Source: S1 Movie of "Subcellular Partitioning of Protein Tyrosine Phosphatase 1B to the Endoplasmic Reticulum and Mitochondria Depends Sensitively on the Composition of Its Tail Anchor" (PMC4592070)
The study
The authors ask where PTP1B, an enzyme that removes phosphate from tyrosines and has long been known on the endoplasmic reticulum, sits inside cells, and what role its short C-terminal tail anchor plays. They tag the whole protein or only the tail with fluorescent proteins and image them in mammalian and yeast cells.

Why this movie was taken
To compare the two constructs over time in live COS-7 cells (monkey kidney). Top row: cells expressing full-length mTurquoise-PTP1B and mCherry-PTP1Btail (only the last 35 amino acids). Bottom row: control cells expressing the Golgi marker GalNAcT2-mTurquoise and mCherry-PTP1Btail, used to check for crosstalk between channels. Columns appear to be mTurquoise (green), mCherry (red) and overlay; the panels carry no labels. Confocal imaging with pulsed-interleaved excitation records both colours almost simultaneously. No treatment is mentioned. There are 60 frames; the caption gives 10 s per frame and 6 min in total, which do not agree. Image width is 132.5 µm (top) or 151.4 µm (bottom).

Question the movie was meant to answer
How do the distributions of the full-length protein and of its tail alone compare in living cells over time?

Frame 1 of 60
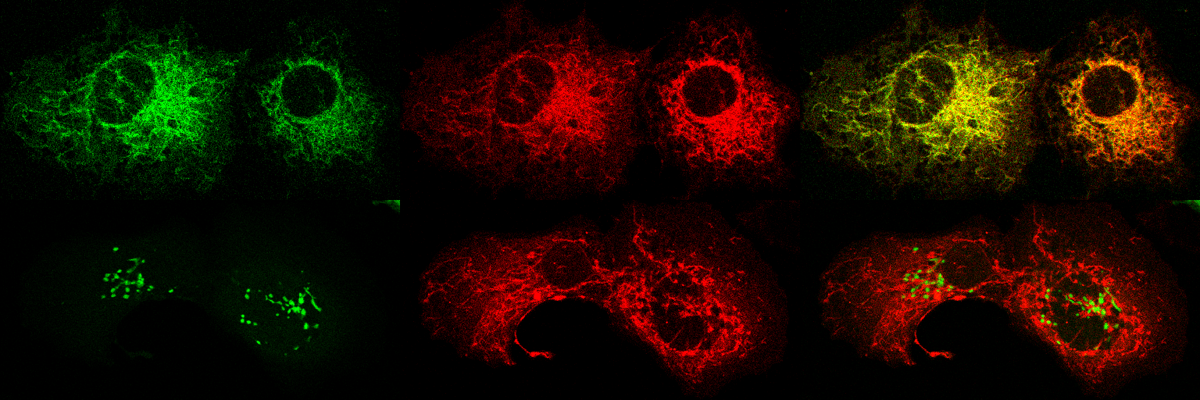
PTP1B is a tail-anchored phosphatase: its C-terminal hydrophobic segment inserts into a membrane after translation, leaving the catalytic domain in the cytosol. Known work places it on the endoplasmic reticulum, a continuous membrane that includes the nuclear envelope, dense perinuclear sheets and peripheral tubules that constantly slide, branch and fuse. The experiment asks whether the last 35 residues alone reproduce the whole protein's distribution as these membranes move.

In the upper cells, both constructs outline the nuclear envelope, fill the membrane-rich perinuclear region and thin into a peripheral lace, so the tail already appears sufficient for ER targeting. The right cell carries more tail signal relative to full-length protein, probably because it expresses the two constructs in different amounts. Strands crossing the left nucleus are probably envelope folds or ER above or below it.

In the control cells, GalNAcT2, a Golgi-resident enzyme, marks separate compact elements near and over the nuclei, while the tail labels a network and nuclear rims. Neither pattern obviously appears in the other channel, arguing against strong crosstalk. Some tail-bearing threads there look thicker and more discrete than ER tubules; mitochondria are a possible second site, but no mitochondrial marker is present to settle it.

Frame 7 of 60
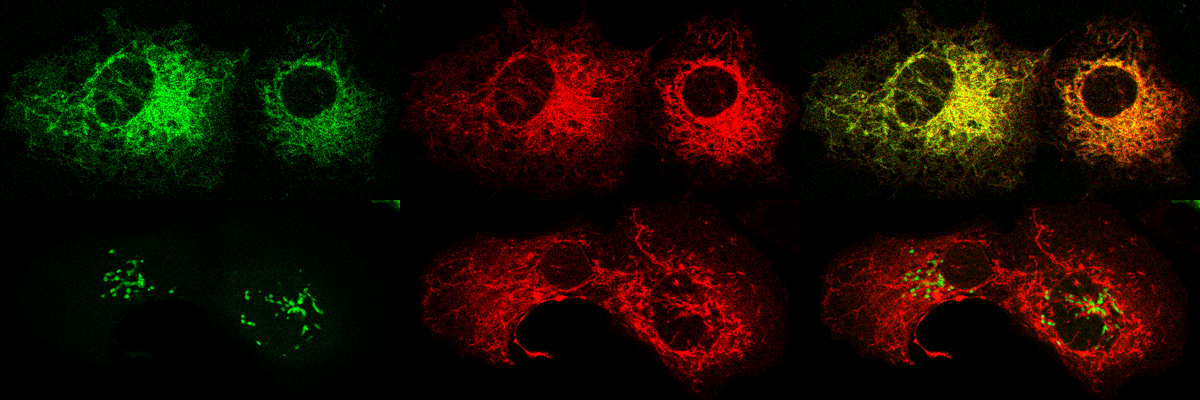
The ER is remodelling locally while its overall layout holds. In the upper cells, the fine peripheral strands and the gaps between them change from frame to frame, as expected if tubules slide, branch and fuse along the cytoskeleton, whereas the nuclear envelope and dense perinuclear membrane stay put. Full-length PTP1B and the tail follow the same rearrangements: the strands at the left nucleus now enclose a clearer rounded compartment in both channels, and the lace above the right nucleus is more visible in both. A small focus shift could contribute to either. Shared movement supports the two proteins occupying the same membrane, with the tail sufficient to keep them there.

In the control cells, the long tail-bearing thread near the right cell's edge loses the kinks and loops along its middle, so its shaft runs more smoothly, while a tuft of short side projections stays attached nearer its outer end. It persists as a discrete body, which is compatible with a mitochondrion but does not exclude a thick ER strand. The GalNAcT2-bearing Golgi elements shift and change shape slightly, yet remain clustered and distinct from the tail's network.

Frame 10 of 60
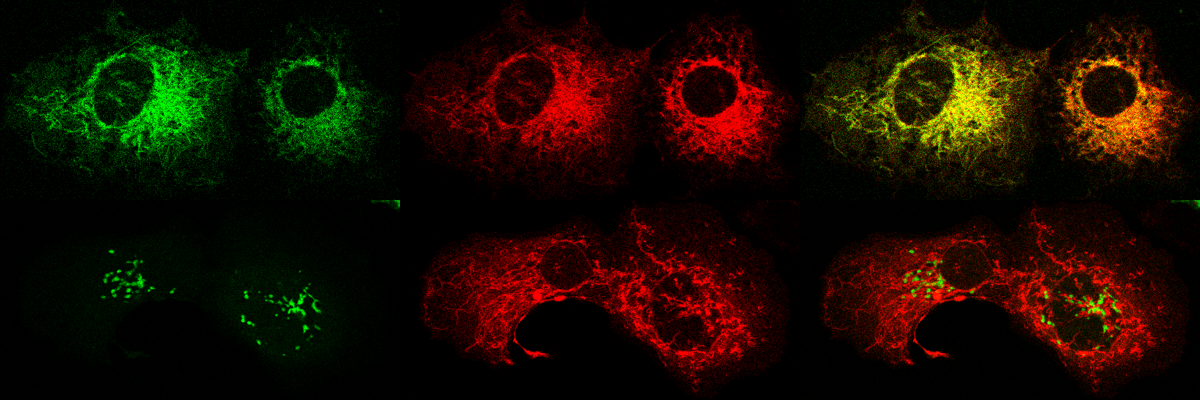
The ER keeps rearranging at the scale of single tubules while each cell retains its overall membrane layout. In the upper left cell, the strands that enclosed a rounded compartment at the nucleus persist briefly, then give way to a looser set of oblique strands in both channels. That compartment was therefore short-lived in this optical section, and focus drift over a folded envelope could explain its loss as well as membrane movement.

Around the right nucleus, small membrane-free gaps in the ER persist with changing outlines, probably where other organelles exclude it, while the network beyond them is redrawn. Full-length PTP1B and the tail continue to share these patterns, with no visible separation of the two.

In the control cells, the long tail-bearing thread keeps its route and its side tuft, while its outer end curls into a small crook near the cell edge. GalNAcT2 remains in discrete Golgi elements that shift only slightly, a slower behaviour than that of the ER.

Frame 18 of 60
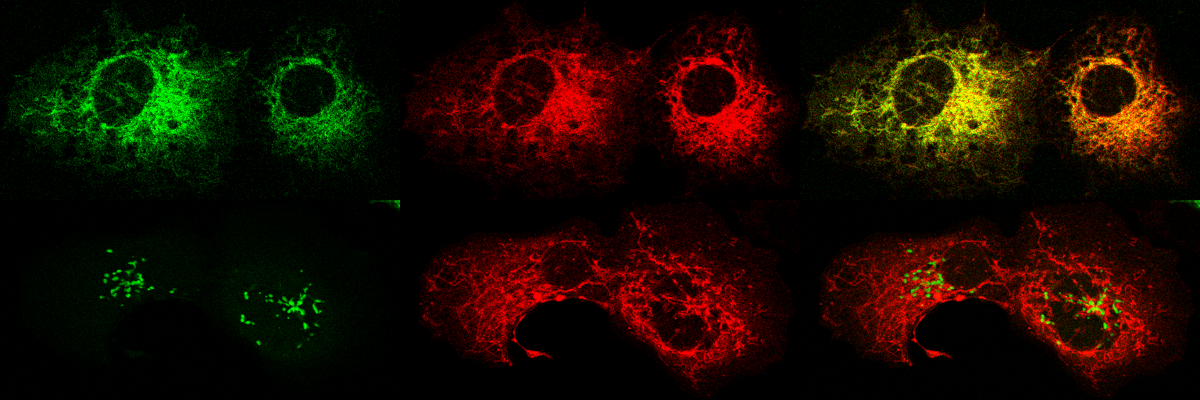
The ER is reshaping around organelles it excludes, while its dense perinuclear domain and the nuclear envelope stay in place. Beside the right nucleus in the upper cells, one small membrane-free pocket becomes sharply bounded early in the interval and then persists, and a second lies along the same side of the envelope. In the left cell, a pocket within the dense ER persists throughout, and another opens below it by the end. Vesicles, endosomes or lipid droplets probably fill these pockets, though none is labelled, and slight focus drift could help reveal them. Full-length PTP1B and the tail are both depleted there and enriched in the surrounding membrane, so the tail still reproduces the whole protein's ER pattern.

In the control cells, the long tail-bearing thread loses the crook at its outer end and grows a new side branch at its bend, while its inner part remains a bright, continuous strand running toward the nucleus. Branching from the shaft makes an ER strand somewhat more plausible, without excluding a mitochondrion. GalNAcT2 stays in its Golgi elements, with no matching pattern in the tail channel.

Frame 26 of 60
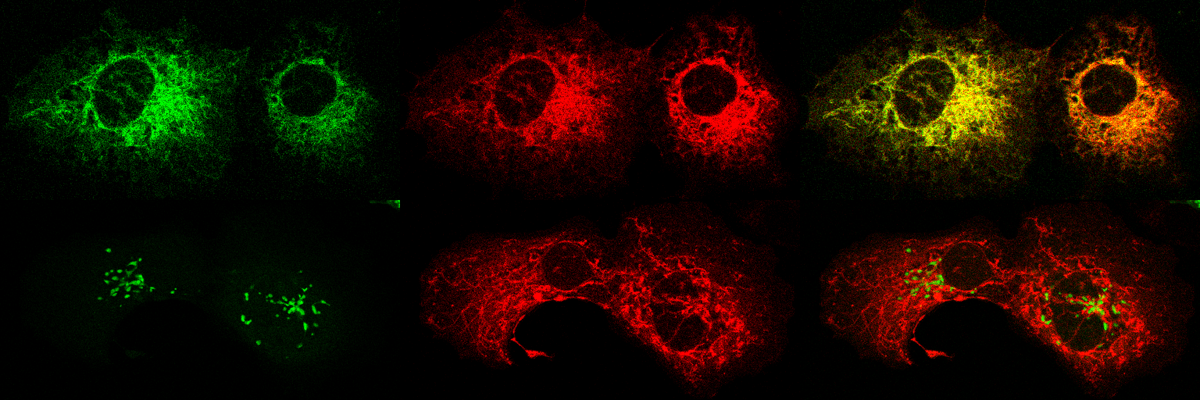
The left upper cell begins to draw in its outer margin: the flank farthest from its neighbour pulls back by up to about 4 µm and becomes concave beside points that still hold the edge out, as expected when an edge retracts between persisting adhesions. The ER inside moves with it, so part of the change in the peripheral network is the cell changing shape, not only tubules sliding. Full-length PTP1B and the tail still change together.

Early in the interval, thin strands appear across the right upper nucleus in both channels, and by the end they are redrawn into an arch. They are probably envelope folds, or ER just above or below the nucleus, and slight focus drift could have brought them into the section. Below that nucleus a slit-like membrane-free gap stays open. In the left cell, the rounded pocket in the dense ER stays clear for most of the interval and then becomes less sharply bounded, so whatever excludes membrane there may have moved or left the focal plane.

In the control cells, the outer end of the long tail-bearing thread bends into a hook while its shaft keeps its route. Either an ER strand or a mitochondrion could do this. GalNAcT2-bearing Golgi elements barely shift, and the tail shows no comparable Golgi pattern.

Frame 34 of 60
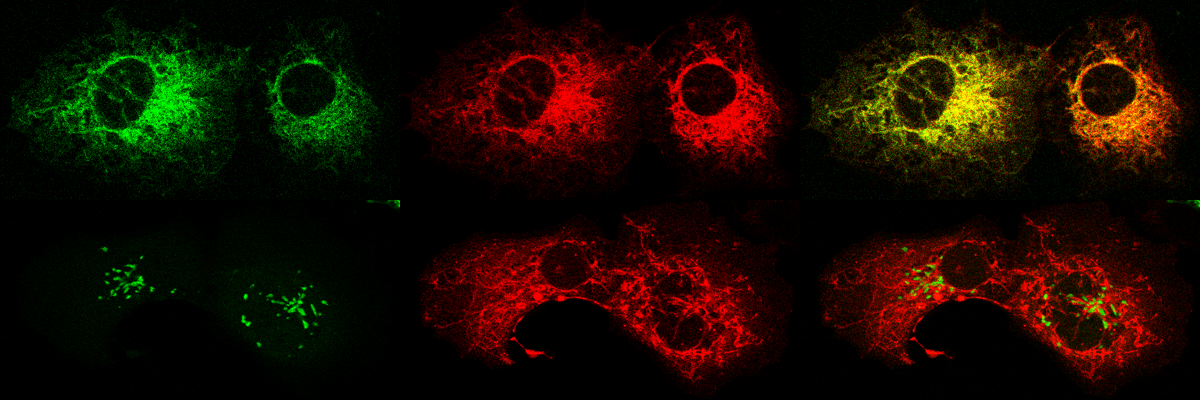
The left upper cell keeps retracting its outer flank, by about another 3 µm, and the edge is now clearly scalloped between points that hold. A thin ER strand curving along the opposite part of its margin keeps its course, so some peripheral tubules are stable amid the change.

In the right upper cell, the slit-like gap below the nucleus stays open but narrows, and the two pockets beside the envelope also shrink or lose their sharp outlines by the end. Departure of the unlabelled organelles that probably fill them could do this, as could slight focus drift. The strands over that nucleus are redrawn: one reaching in from the envelope brightens and persists, while others shift and fade. Full-length PTP1B and the tail still share these patterns.

In the control cells, the tail-bearing thread's hooked end opens into a small branched tip on a steady shaft. In the left control cell, tail-bearing tubules joined at three-way junctions come to border one large open polygon in the outer lobe, which is how an ER network behaves when tubules slide and polygons merge. GalNAcT2-bearing Golgi elements shift slightly within their clusters, with no matching pattern in the tail channel.

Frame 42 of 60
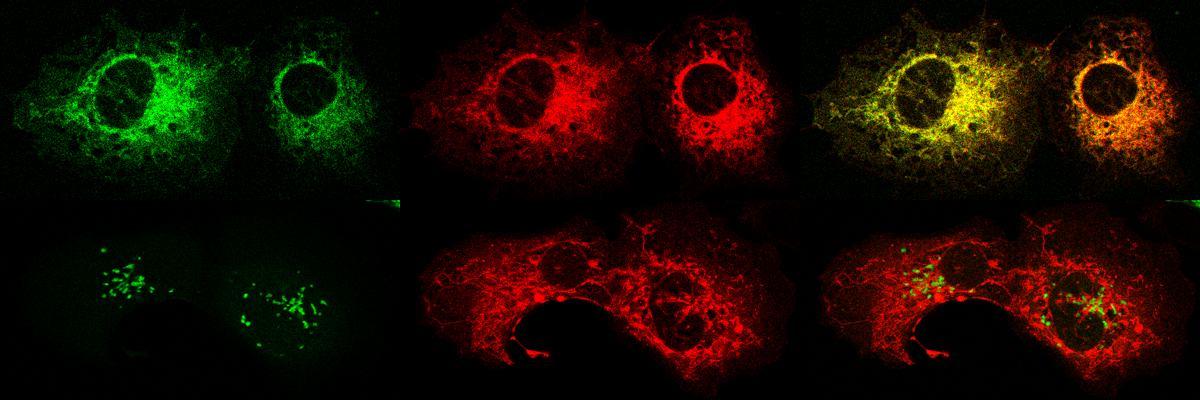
The ER is rearranging locally around excluded bodies while the left upper cell continues to retract. Below the right nucleus, the narrow gap rounds up into a sharply bounded pocket by mid-interval and persists; in the left cell, the dimmed pocket in the dense ER becomes clear again and a neighbour lies beside it. Vesicles or other organelles moving between ER strands could produce this, as could a slight focus change. The wider mesh of the dense ER does not measurably coarsen, so this is not a general loosening. Full-length PTP1B and the tail outline the same spaces.

The left cell's edge withdraws a further 2 to 3 µm in places. An ER strand reaching toward that edge thins behind its end, leaving a bright separate knot in both channels, perhaps where the tubule collapsed while its tip stayed attached.

In the control cells, the tail-bearing thread's branched tip draws out into a slender fork on a persistent shaft. That fits ER tubule extension, but mitochondria can also send out thin motor-driven tubules (PMC7478960), so it does not settle the identity. Across the right control nucleus, tail-bearing strands gather into a radiating bundle. GalNAcT2 stays in its Golgi clusters, with no matching tail pattern.

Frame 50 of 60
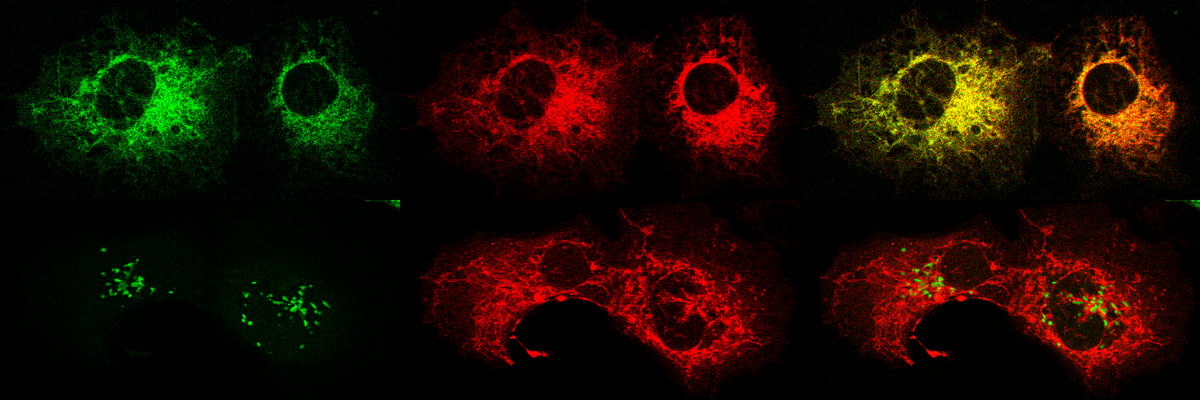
Excluded spaces in the ER end independently of one another. The small pocket below the right nucleus disappears from the section early in the interval and does not return, and the membrane beside that envelope becomes more compact by the end. Departure of whatever occupied the pocket, followed by ER filling the space, would explain this, though a slight focus change could too. The left cell's rounded pocket instead stays sharply bounded, with a second beside it. Full-length PTP1B and the tail still show the same layout, with no visible segregation.

The left upper cell's lower outer flank withdraws by about another 2 µm, and thin processes trail from the points that still hold, resembling retraction fibres. A straight strand appears near the drawn-in edge in both channels.

In the control cells, one arm of the thread's fork persists and lengthens while the other side projections gather into a compact knot at the junction. In the left control cell, the tubule that bounded the large polygon loses its inner connection and shortens, so the network pulls out of part of the outer lobe although the cell edge stays in place. That is ER tubule retraction rather than cell retraction. GalNAcT2-bearing Golgi elements only jostle within their clusters, and the tail still shows no matching pattern.

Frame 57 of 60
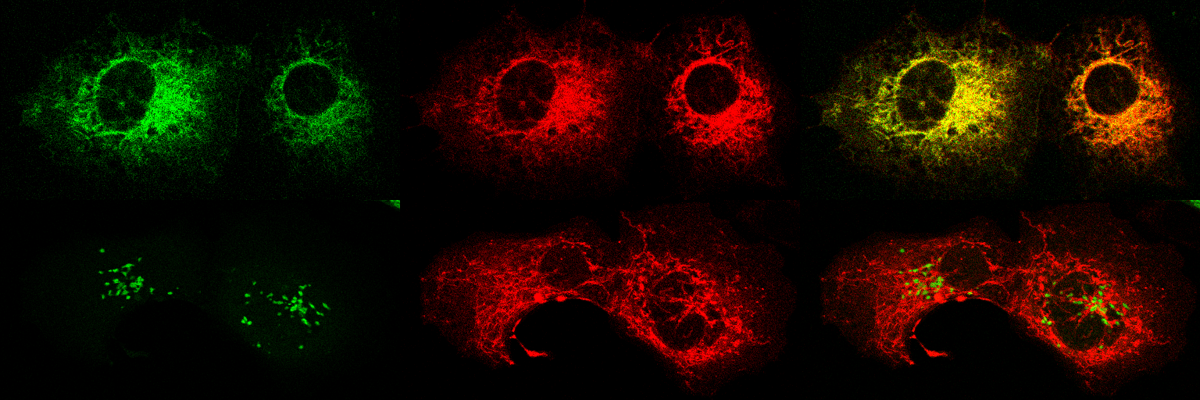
The ER near the right upper nucleus opens into more distinct strands and loops. Gaps reopen beside the envelope, and above the nucleus thick curved strands writhe and coil, some with what look like free ends. These are probably ER tubules, but worm-like bodies of this kind could also be mitochondria carrying both proteins. In the left cell, the strands crossing the nucleus recede until mostly a small central spot remains, and the straight strand near the retracted edge curls up. The outer lace dims there, partly because that edge has drawn in. Both nuclear sections become slightly smaller, so a move of the focal plane toward the middle of the nuclei is not supported; a shift of another kind cannot be excluded. The rounded pocket in the left cell persists beside its neighbour, and full-length PTP1B and the tail still change together.

In the control cells, the knot on the tail-bearing thread loosens to a short stub, its remaining arm becomes wavy, and a curved branch sweeps out from the foot of the shaft and joins neighbouring strands. Its identity stays unresolved. The last tubule in the emptied part of the left control cell's lobe shortens away. GalNAcT2-bearing Golgi elements barely move and still have no tail counterpart.

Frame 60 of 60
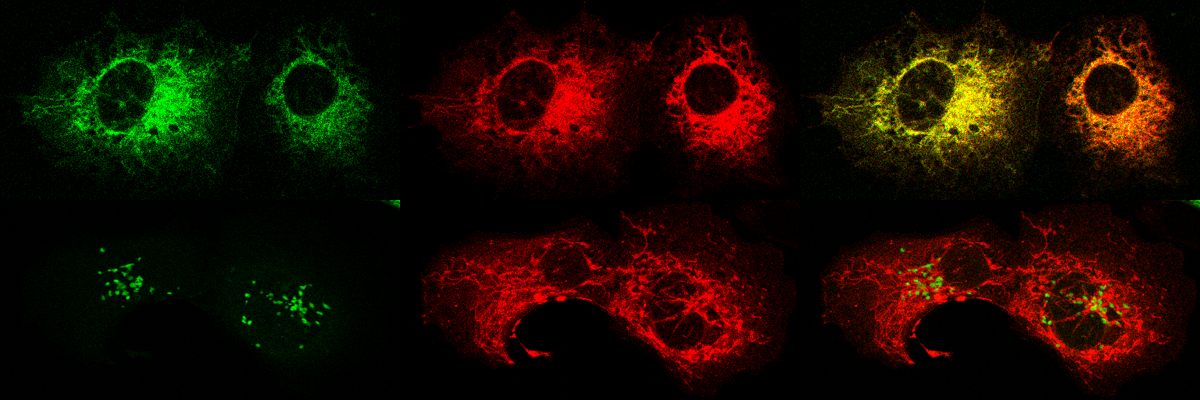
The ER keeps remodelling at tubule scale to the end, and full-length PTP1B and the tail never visibly part. In the left upper cell, the two neighbouring membrane-free pockets in the dense ER both remain clear in each channel. Straight strands extend at that cell's outer margin toward the point that still holds the retracting edge, so ER is again reaching into the narrowed margin, probably along microtubules there or under tension from the attached tip. In the right cell, the gaps beside the envelope persist and the curved strands above the nucleus keep changing shape.

In the control cells, the tail-bearing thread holds its shaft and remaining arm, with small rounded bodies near its junction; its identity stays open. GalNAcT2 remains in nearly stationary Golgi elements, and neither pattern appears in the other channel, so crosstalk cannot easily explain the upper cells' match. The tail therefore appears sufficient for the whole protein's ER-like distribution, although without a mitochondrial marker a shared mitochondrial pool cannot be excluded.

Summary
PTP1B is a tail-anchored phosphatase. Its hydrophobic C-terminus holds it in membrane while its catalytic domain faces the cytosol, so its signal follows that membrane. In the upper cells, full-length PTP1B and the tail outline the nuclear envelope, fill the dense perinuclear ER and thin into a peripheral network throughout. Strands and gaps change from frame to frame within that layout. Spaces that exclude both proteins open, persist or close: a gap below the right nucleus is open by about frame 18, rounds into a sharp pocket by frames 38 to 40 and is gone by about frame 47, whereas one in the left cell blurs around frames 24 to 36, clears again and remains at frame 60. The left upper cell also retracts its outer edge, by up to about 10 µm on one flank, and loses roughly 9% of its visible area while its neighbour's stays nearly constant. In the control cells, GalNAcT2 stays in nearly stationary Golgi elements while tail-bearing strands rearrange and withdraw from part of one lobe. Frame 60 falls at about 9.8 min if frames are 10 s apart, or about 6 min by the caption's total, so I give no rates.

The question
Full-length PTP1B and its tail have closely matching distributions, and they keep matching as the membranes move. Their fine patterns correlate at about 0.85 in the left cell and 0.80 in the right from start to finish. Comparing one channel with the other five frames later lowers this to about 0.5 to 0.6, much as it does within a single channel, so the match follows moving membrane rather than a fixed outline. In the control cells the fine Golgi and tail patterns are uncorrelated, which argues against strong crosstalk. The movie therefore answers the comparison clearly at this resolution: the last 35 residues appear sufficient for the whole protein's visible pattern. It only partly answers where PTP1B sits. ER fits best, and the left control cell's network of three-way junctions supports it, but some thread-like elements could be mitochondria, and no ER or mitochondrial marker is present. Tail anchors can be shared between the two: in COS-7 cells, one SLMAP tail variant reaches mitochondria as well as reticular membranes including the ER, while a more hydrophobic variant does not reach mitochondria (PMC2712456).

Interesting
First, the right upper cell carries nearly twice as much tail signal relative to full-length protein as the left, yet full-length PTP1B keeps a similar pattern. Membrane insertion may not be saturated at these levels. I am confident in the ratio difference and less so in this explanation; titrating tail expression and measuring the membrane-bound fraction of full-length protein would test it.

Second, membrane-free pockets have individual lifetimes, which suggests that ER moulds around separate organelles arriving and leaving. The pockets are clear, but their contents are a guess; imaging in three dimensions with lysosome, endosome and lipid droplet markers would identify them and exclude focus drift.

Third, a long tail-bearing thread in the right control cell keeps its outer shaft while its tip hooks, forks and lengthens and its inner end is reconnected. It could be an ER strand on a microtubule, or a mitochondrion carrying a second pool of tail; mitochondria too can extend thin motor-driven tubules (PMC7478960). I cannot decide between them; co-imaging ER and mitochondrial markers, then depolymerising microtubules, would help.

